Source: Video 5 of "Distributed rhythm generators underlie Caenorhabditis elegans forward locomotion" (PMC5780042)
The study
The authors use optogenetics and ablation in C. elegans to ask where in the motor circuit the rhythm of forward swimming is generated, and whether there is more than one generator.

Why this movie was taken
It tests how the body moves when nerve cord connections to the head are cut. A pulsed infrared laser severed the ventral and dorsal nerve cords (VNC, DNC) of day 2 adults; after at least 4 h each worm swam in a thin chamber of 17% dextran and was filmed in dark field (worm bright). A 200 Hz vibration was applied for 10-20 s periods during recordings. There are four parts, with title cards. Part 1: Punc-17::GFP worm, both cords cut posterior to the pharynx. Parts 2-4 probably add nerve ring (head) damage and/or a second cut posterior to the vulva; follow their cards. Green triangle: head; green line: apparently the tracked centreline. Red clock in seconds, possibly restarting in each part; no scale bar seen.

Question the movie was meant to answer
How do the head, mid-body and tail each move after the cords are cut, and how do their movements compare in rhythm and direction?

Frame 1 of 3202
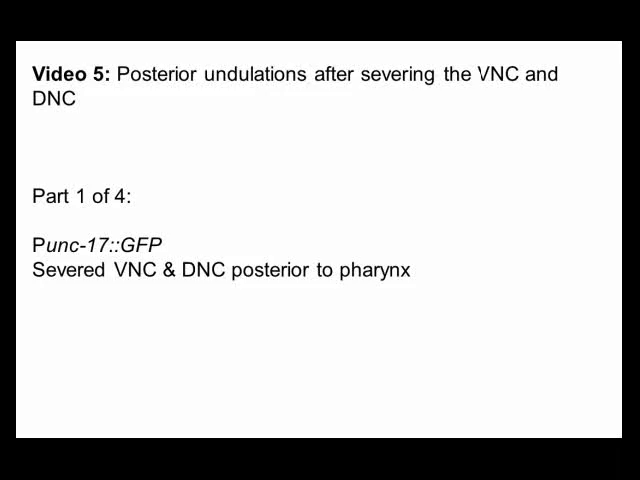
The system is the forward-swimming circuit of an adult *C. elegans*. Body-wall muscles along the dorsal and ventral sides contract in alternation, driven by cholinergic motor neurons (the B-type neurons for forward movement), while GABAergic D-type neurons relax the opposite side. Most motor neuron cell bodies lie in the ventral nerve cord, and commissures carry processes to the dorsal cord. Head interneurons such as AVB send axons down the ventral cord to excite the B neurons. In intact worms, bends normally start near the head and travel tailward, helped by proprioceptive coupling, in which bending of one region prompts the next to bend.

In this worm both cords are cut just behind the pharynx, so the head should be disconnected from most mid-body and tail motor neurons along the cords, although muscle and cuticle still link them mechanically. Punc-17::GFP marks cholinergic neurons, probably to guide the laser. If the head alone generated rhythm, the body behind the cut should fall still or be moved only passively; an independent rhythm there would point to generators outside the head.

No worm is visible yet. The card gives only the surgery and announces posterior undulations, so the state of movement remains to be seen.

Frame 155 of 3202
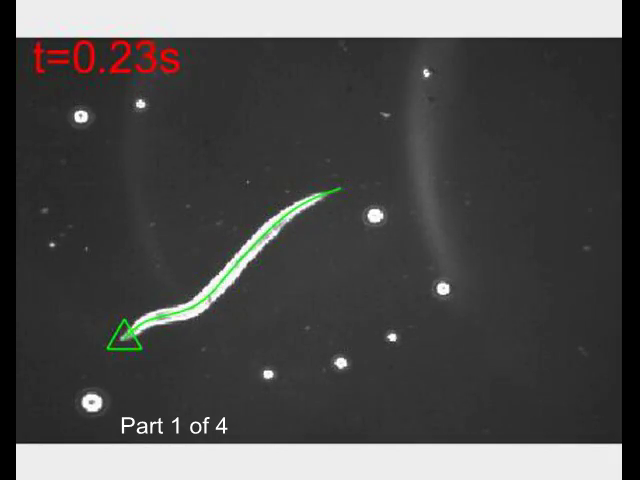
The worm's body-wall muscles are holding, or passing through, alternating bends on both sides of the cut: the head curves one way, the strongest bend, roughly a quarter to a third of the way back, curves the other, and the rear half curves gently back again. The pharynx fills only about the front sixth of an adult, so those two rear bends probably lie behind the cut (the wound itself cannot be seen in dark field).

If so, the body behind the cut is neither straight nor a rigid continuation of the head's curve. B motor neurons cut off from the head may still be exciting one side while D neurons relax the other. One posture cannot prove this, because residual muscle tone, elastic recoil or mechanical pull from the head could also leave a bent body.

The recording has only just begun, at 0.23 s, so neither rhythm nor wave direction can be judged. The test is whether the rear bends reverse or travel, and whether they keep the head's tempo.

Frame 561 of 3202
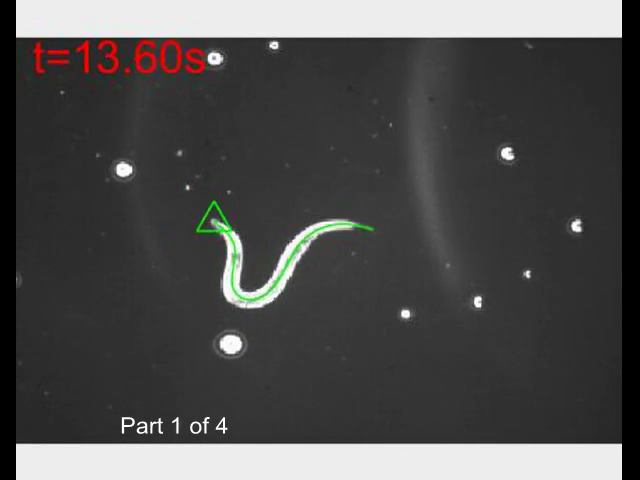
The motor circuit behind the probable cut is producing a regular rhythm, slower than the head's. Until about 10 s the body from a third of the way back alternates about once a second, and each change of curvature travels tailward, taking about 0.7 s from one third to three quarters of the body. Posterior B and D motor neurons are probably alternating dorsal and ventral drive in sequence without cord input from the head.

The head meanwhile pulses its counterbend about twice a second, almost always to the same side. The large bend just behind it also keeps its side, only deepening and easing. From about 10 to 13 s the rear nearly stops, yet the head goes on flexing about twice a second. Simple towing should have kept the rear moving, so mechanical pull alone is unlikely to set its rhythm. A two-to-one lock while both are active remains possible.

From about 13.2 s the rear bends again. The worm gains about a third of a body length during the active bout and almost none in the pause, so the thrust comes mainly from the tailward waves.

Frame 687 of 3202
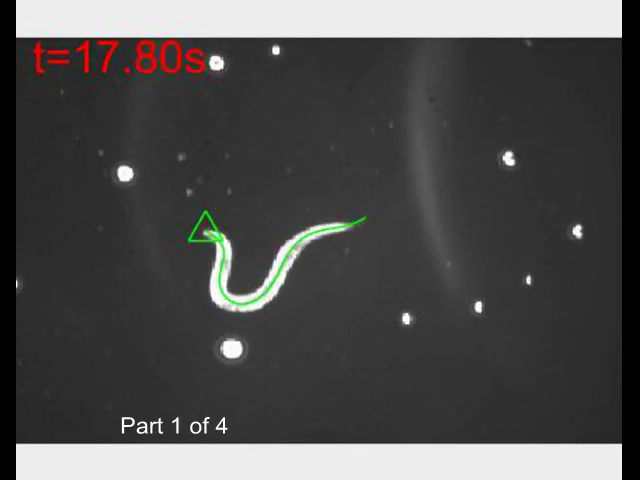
Head and body now separate in both directions. From about 14.4 to 16.2 s the rear stays almost still around one deep bend, while head motor neurons flex and straighten the tip about twice a second. From about 16.4 s this reverses: the head holds a strong counterbend to one side, and the body behind the cut alternates. The rear curves one way at 16.8 s, the opposite way with the tail curled by 17.23 s, and back by 17.43 s, so one cycle takes about 0.6 s, faster than in the first bout.

A head held in one posture gives no rhythmic tug for the body to copy. Posterior B and D motor neurons are therefore probably switching dorsal and ventral drive from a source behind the cut. The flexion that deepens just behind the large anterior bend at 17.0 s appears at the tail by 17.23 s, consistent with a tailward wave.

The large anterior bend opens and tightens without changing sides, and the worm gains little ground. The renewed rear activity could follow a vibration, but its timing is unmarked.

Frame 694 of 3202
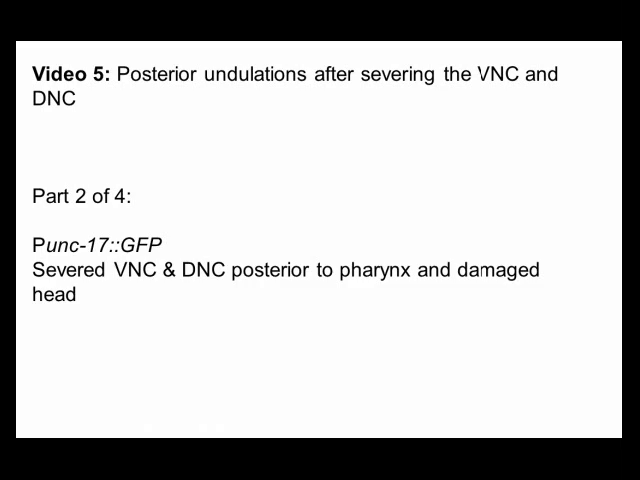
The muscles behind the probable cut were still passing bends tailward when part 1 ended. Between 17.80 and 18.00 s the head's counterbend barely changed, while the large anterior bend spread back past mid-body and the opposite rear bend shifted toward the tail tip. This short step fits the earlier tailward waves, again beside a head that held still. The continuous clock and posture make this still the first worm, despite its caption already reading part 2.

The new card announces cut cords plus a damaged head. In part 1's first bout a head flexing about twice as fast as the body could still have nudged it through muscle and cuticle, and stretch-sensitive motor neurons might then have amplified the tug. Damaging the head should weaken that drive. If the posterior still alternates beside a quiet head, its own motor circuit becomes the likelier source of rhythm. No worm is visible yet.

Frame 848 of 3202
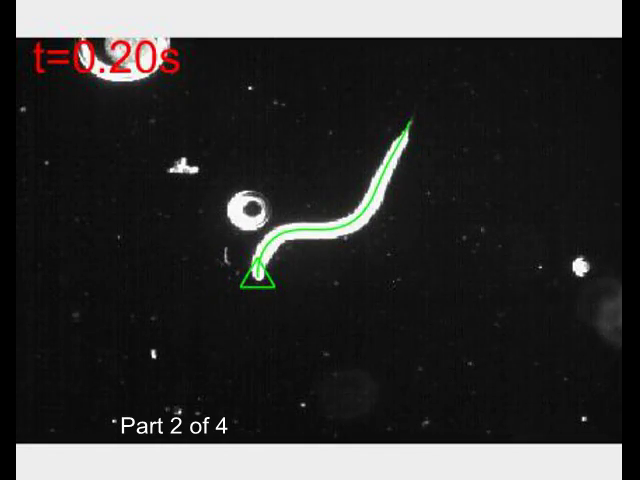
The second worm's body-wall muscles hold opposing bends despite cut cords and a damaged head: one bend lies about a fifth of the way back, the opposite bend is near mid-body, and the tail curves only slightly back again. The mid-body bend probably lies well behind the cut. The anterior one may span it, so it cannot be assigned to head or body circuit with confidence. The head tip itself is nearly straight, without the strong counterbend seen in the first worm, but one posture does not show that head drive is lost.

Opposing bends are what alternating dorsal and ventral drive from posterior B and D motor neurons would produce. Residual muscle tone or a posture left from earlier movement could look the same at 0.20 s. The informative change would be the mid-body bend reversing or shifting tailward while the head stays nearly still; if the head swings first, mechanical towing remains possible.

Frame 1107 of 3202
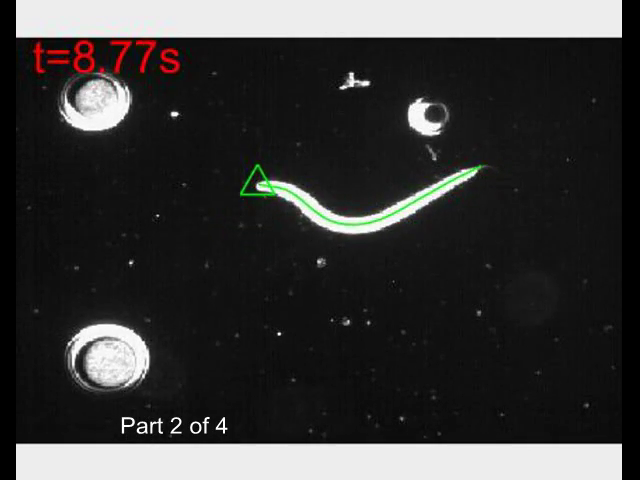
The second worm's body behind the cut is swimming rhythmically beside a damaged head that hardly bends on its own. Until about 6 s the body from a quarter of the way back changes sides about once a second (0.95 Hz). Each change starts just behind the head and travels tailward, reaching the rear about half a second later. The head itself keeps one shallow curve, varying little and never changing sides, so its visible swings are mostly the body carrying it round.

With no head oscillation of comparable size to copy, the rhythm probably comes from motor neurons behind the cut, with B neurons exciting and D neurons relaxing opposite sides in turn. Small neck movements could still contribute. Around 3.2–4.0 s the tail flips faster, between samples only 0.2 s apart, which hints that it can outpace the middle.

From about 6 s the waves slow, and one bend lingers behind mid-body for more than a second before fading. The worm advances roughly two-thirds of a body length relative to particles, most of it during the fast waves, as expected when bends travel tailward.

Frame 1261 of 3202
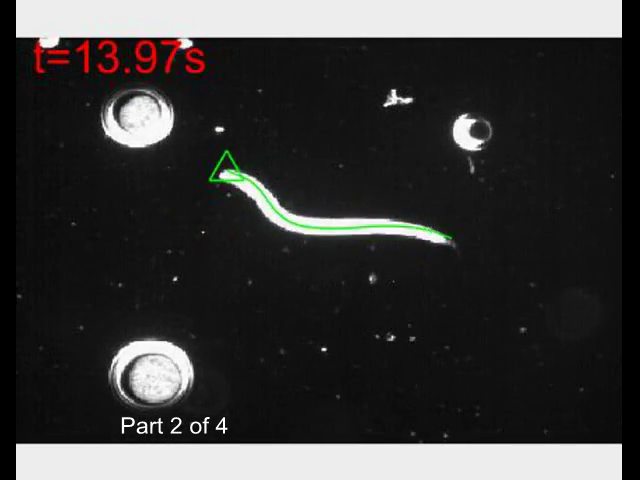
The second worm's motor circuit behind the cut resumes rhythmic bending, while the damaged head keeps its single shallow curve. After a slow spell, from about 10.2 s the body a third of the way back reverses every 0.6 s or so, a full cycle of about 1.2 s (0.85 Hz). Each bend travels tailward, taking about half a second to pass from a quarter to two-thirds of the way back. The region just behind the head takes part in each cycle, but the head in front of it does not change sides, so an oscillating head is an unlikely source.

Between 10.2 and 11.2 s the tail does something different. It curls, uncurls slightly past straight and curls again about every 0.4 s, roughly three times per body cycle. B and D motor neurons near the tail may be generating this faster beat locally, although the burst is brief and close to the limit of the sampling.

The tail's movement then shrinks while the middle keeps cycling. The worm gains roughly a third of a body length, so net thrust remains headward.

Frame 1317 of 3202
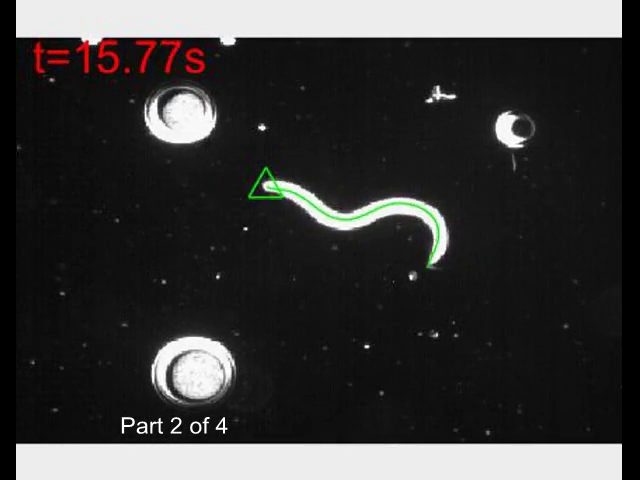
The rear of the second worm makes a strong, fast flexion that is not handed down from the front, a clear hint of posterior drive. From 13.97 s a bend passes back through the middle and fades by 15.20 s, while the region just behind the head flexes the opposite way and stays flexed through 15.57 s. The damaged head itself barely changes its shallow curve.

Then, within 0.2 s, the rear third curls sharply by 15.77 s, at the same moment as the body a third of the way back flips to the other side. At 15.57 s the rear was straight and the middle only slightly curved, with no bend of that direction approaching. The preceding waves took about half a second to cover that distance. Two regions switching together, in opposite directions, suggest that posterior B and D motor neurons were recruited locally. A response to vibration (onset unmarked), reaching both regions at once, or a stretch response could explain the coincidence.

The worm gains almost no ground.

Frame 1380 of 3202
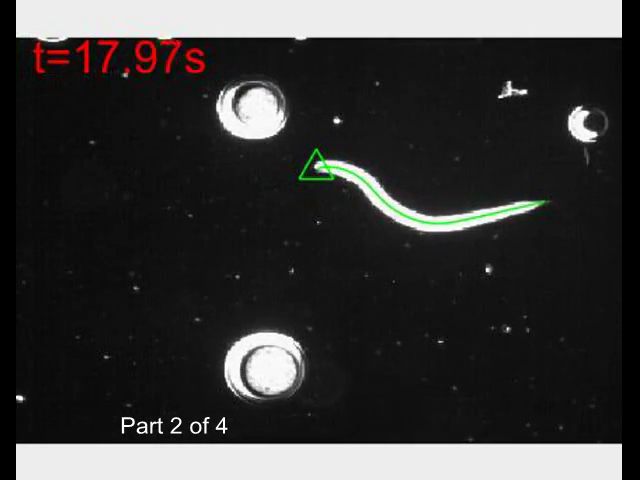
The second worm's motor circuit sends another bend tailward, then slows and loses amplitude. Between 15.77 and 16.57 s the bend a third of the way back moves to beyond mid-body, while the sharp rear curl disappears by about 16.4 s. B motor neurons switching on in sequence behind the cut, helped by stretch coupling, would produce this.

The body just behind the head flexes the opposite way at 16.4–16.8 s, the next half-cycle, but this bend weakens before reaching the rear. By about 17.2–17.4 s the whole body is only gently curved. From 17.6 s a bend reappears a third of the way back, spreads to mid-body and stays there. The cycle has stretched to nearly 2 s, from about 1.2 s earlier, and the tail is almost still. The damaged head keeps its shallow curve throughout, so fading drive behind the cut, rather than a change in head movement, probably accounts for the slowing. The worm gains little ground.

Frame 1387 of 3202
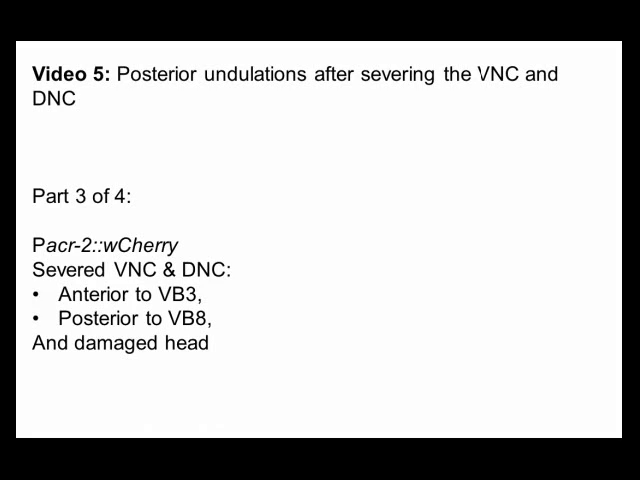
The circuit is about to be divided into three: the new card announces a worm with both cords cut ahead of motor neuron VB3 and again behind VB8, plus a damaged head. No worm is visible yet. The second worm's recording ended with waves arising behind a head that scarcely bent, but a single cut could not show whether the middle and tail have separate sources of rhythm.

The *acr-2* promoter labels cholinergic A- and B-type motor neurons, so wCherry probably guided the cuts. The middle segment should keep B, A and D motor neurons, but lose cord input from AVB cell bodies in the head and from PVC in the tail. Cut axon fragments might still couple local B neurons electrically, and muscle and cuticle still join all three segments mechanically.

If mid-body and tail each alternate at their own tempo, separate generators become likely. If bends cross the second cut smoothly at one tempo, stretch coupling could be linking them.

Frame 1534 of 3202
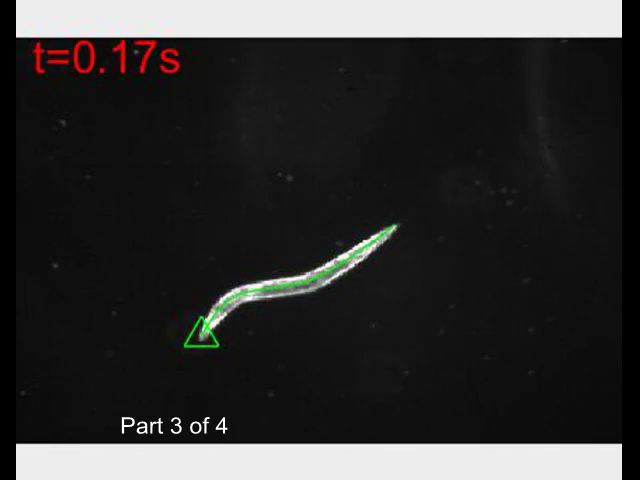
The third worm's middle segment, the stretch isolated by the two cuts, holds a shallow bend just past mid-body, opposite in direction to a stronger bend about a quarter of the way back. Judging from usual cell positions, VB3 lies roughly a quarter to a third of the way back and VB8 somewhat behind the vulva. The mid-body bend therefore probably belongs to the isolated segment, whereas the anterior one may lie at or across the first cut and cannot be assigned to either circuit.

Behind the mid-body bend the tail segment is nearly straight. Its muscles could be weakly driven, evenly balanced on both sides, or caught passing between bends, and at 0.17 s these cannot be separated. Nor does the mid-body curve prove rhythm, since residual tone could hold it. What matters next is whether the middle reverses without a matching head swing, and whether the tail follows it with a delay or alternates at its own tempo.

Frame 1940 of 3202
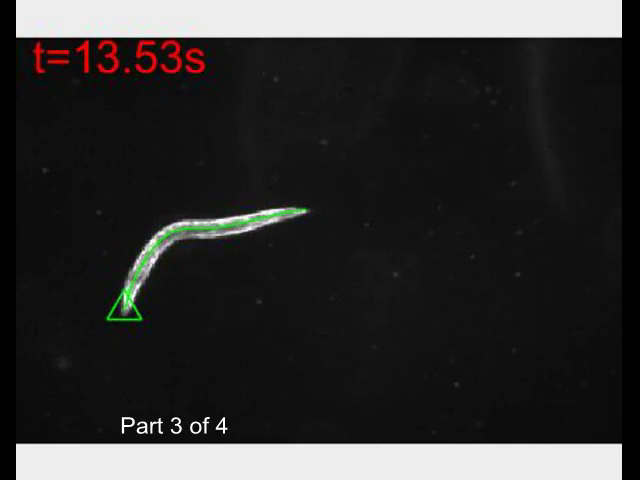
The third worm's isolated middle and its tail now beat at different tempos. From about 2 to 10.5 s the body between a fifth and a half of the way back changes sides rhythmically, roughly once every 1.6–1.8 s (about 0.6 Hz). Each bend travels tailward through the segment in about 0.6 s. The damaged head scarcely bends, so it is not handing this rhythm down.

The tail is almost straight and still until about 2.8 s, even while the middle flexes deeply. It then alternates about 1.1–1.4 times a second, roughly twice the middle's rate, with curvature moving toward the tail tip and almost no correlation with the middle. The tail's beating goes on until about 12.8 s, including stretches when the middle is nearly steady, as at 8.4–9.2 s. Some middle bends do reach past the second cut, such as the deep flexion at 6.73 s, so the segments are not wholly uncoupled.

B and D motor neurons in the middle and tail therefore probably run separate rhythms once both cords are cut. Stretch or mechanical coupling could still nudge the tail, but does not readily explain a different tempo. The worm advances nearly half a body length headward.

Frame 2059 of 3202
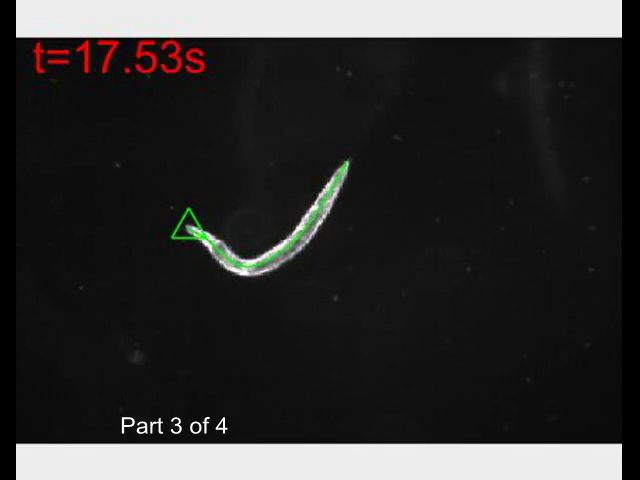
The third worm's middle segment switches sides through a bend that arises behind the head and is not handed down from it. The old bend at about a third of the way back eases from 13.53 to 14.17 s. By 14.93 s an opposite bend has appeared just behind mid-body, while the front still curves the old way. This posture barely changes until 16.17 s, then by 16.93 s the mid-body flexes deeply. Passive recoil would not deepen a bend, so B motor neurons there probably drove it, perhaps with D neurons relaxing the opposite side. Vibration (onset unmarked) could have triggered it.

By 17.53 s its peak lies nearer the head, about a third of the way back, opposite to the usual tailward wave. A headward spread is possible, but so is a missed cycle. The tail segment stays fairly straight, swung round by the middle, and shows no clear rhythm of its own here. The worm makes no clear headward gain after 14.93 s, consistent with bends building in place.

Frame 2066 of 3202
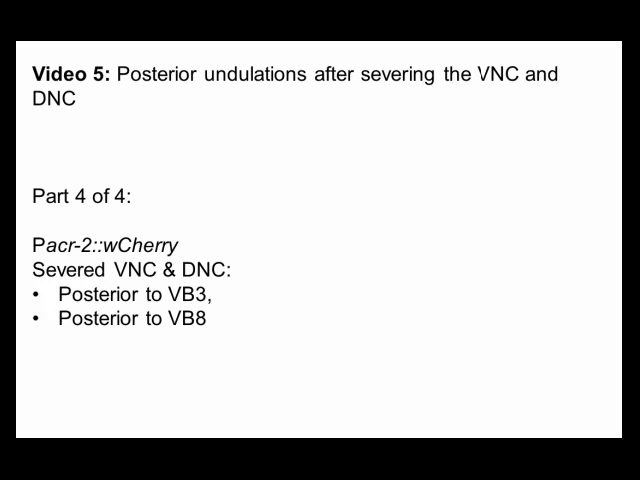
The motor circuit is again to be divided into three, now probably with a working head: the new card lists both cords cut behind VB3 and again behind VB8, and no head damage. No worm is visible yet. The third worm's tail had beaten about twice as fast as its middle before both fell quieter.

Cutting behind VB3 rather than ahead of it leaves VB3 with the head, so the middle should keep roughly VB4 to VB8 with neighbouring DB, A and D neurons. VB9 to VB11 and the posterior DB neurons should remain with the tail, along with PVC cell bodies.

An intact head should swing more strongly, allowing a three-way comparison of tempo, but also restoring a mechanical pull that stretch-sensitive B neurons could follow. A middle or tail that keeps a different tempo from a vigorously beating head would argue for separate generators. Matching tempos would be ambiguous, since tissue coupling could lock separate rhythms together.

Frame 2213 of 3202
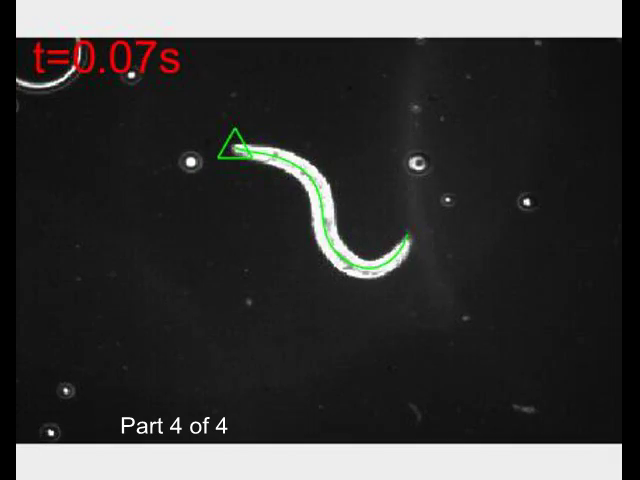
The fourth worm's muscles hold two opposing bends: one about a third of the way back, and a deeper one, opposite in direction, about seven-tenths back that carries on into the tail. By usual cell positions, the front bend may span the cut behind VB3, and the rear bend probably spans or lies just behind the cut behind VB8. The middle segment would then contain the changeover between them.

The tail segment curves strongly, unlike the nearly straight tail with which the third worm began. Its own B and D motor neurons could be driving one side, but muscle tone or a bend passed back through the tissue would look the same at 0.07 s. The smooth S also resembles a normal swimming posture, so it does not yet show separate segments.

The head tip is almost straight, so the vigorous head swing expected without head damage is still untested. The useful test is whether the rear bend reverses on its own schedule or follows the front bend at a fixed delay.

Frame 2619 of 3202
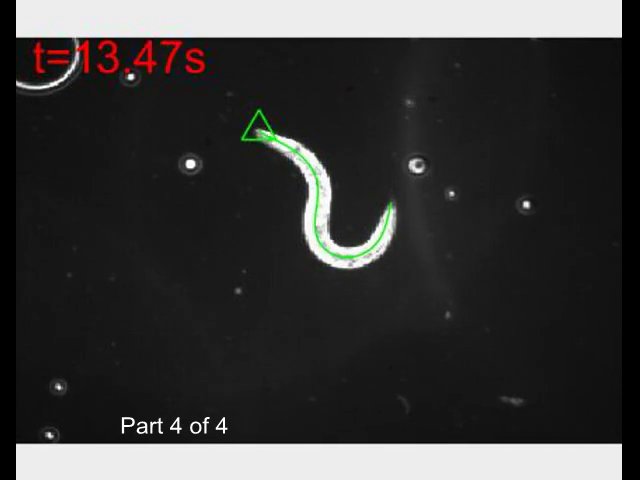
The fourth worm's tail first beats beside an almost motionless middle. Until about 4 s the tail segment curls and swings past straight about every 1.2–1.4 s (0.74 Hz), with curvature moving toward its tip, while the middle hardly changes. Tail motor neurons are probably alternating dorsal and ventral drive locally. The head flexes to one side at a similar tempo over these few cycles, so a weak mechanical link cannot be excluded.

The uncut nerve ring then drives a hook-like head curl at about 4.1–4.3 s, while the tail's beat dies down. At about 6.3 s the head flips to the other side, and this single bend spreads slowly back, reaching mid-body within a second and the tail by about 10 s. It crosses both cuts, so muscle, cuticle and stretch-sensitive motor neurons can probably still pass a bend along, about four times more slowly than the waves in the first two worms crossed their bodies. Before it arrives the tail snaps the opposite way at about 8.7 s, so the tail is not just following.

The head continues with smaller flexions and swings back by 12–13 s, while the deep rear bend stays. The worm gains almost no ground.

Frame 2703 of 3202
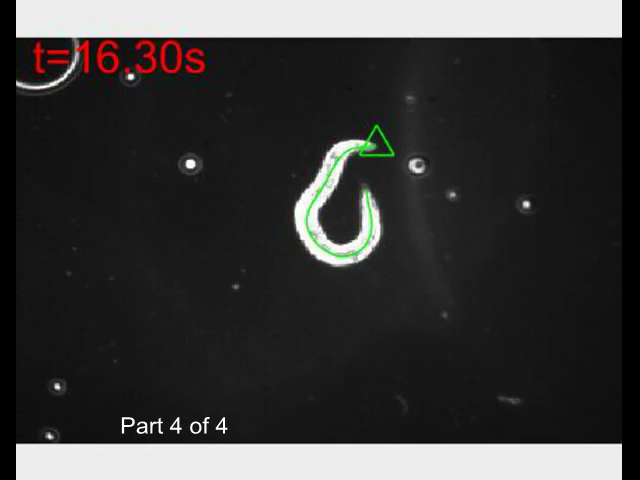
The fourth worm's head reverses while the body behind the cuts stays bent to one side, so the head's tempo is not simply copied rearward. Head motor neurons switch the front from its old curve to a sharp flexion toward the tail between 13.47 and 14.87 s. The old bend a quarter to a third of the way back shrinks to a slight counter-curve instead of travelling rearward at full strength, so it probably fades near the cut behind VB3.

The deep rear bend never changes sides or slides off the tail. It opens slightly by 14.47 s, then tightens and curls the tail inward by 15.47 s. That tightening suggests active contraction of one side, with B motor neurons there probably driving it. Because it follows the head's flexion by roughly half a second, a mechanical tug or stretch response is not excluded.

From 15.47 to 16.30 s the whole worm nearly holds this curled posture and makes no headward gain. The rear shows no oscillation of its own here, so separate movement is supported but a separate rhythm is not.

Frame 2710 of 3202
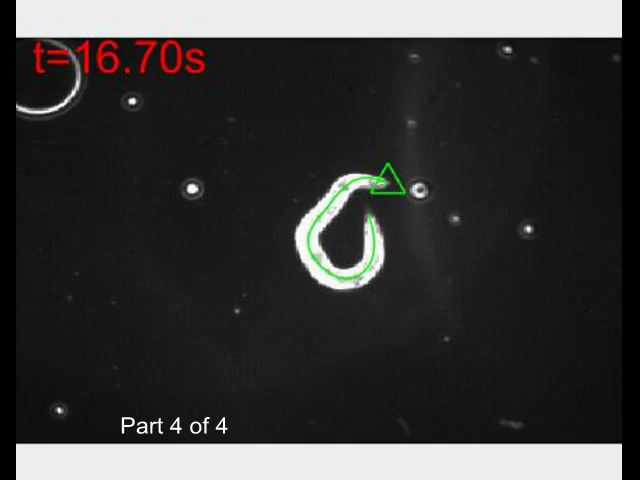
The fourth worm's head flexion spreads rearward within the front third, and the body behind the cuts does not respond. The head is still strongly curled at 16.47 s and has opened slightly by 16.70 s. Meanwhile the region just behind it bends further the same way, so the slight counter-curve there is gone. This suggests that drive within the head segment, which still has its nerve ring, spreads back toward the cut behind VB3.

The large rear bend keeps its side, depth and position, and the tail stays curled inward. Posterior B motor neurons are probably still exciting one side, although slow muscle relaxation against viscous fluid could also hold the curve this long. A head movement this small and quick may be too weak a tug to engage stretch-sensitive neurons behind the cuts.

The rear makes no headward gain relative to nearby particles. In 0.4 s, its stillness shows different timing from the head, but not an independent rhythm.

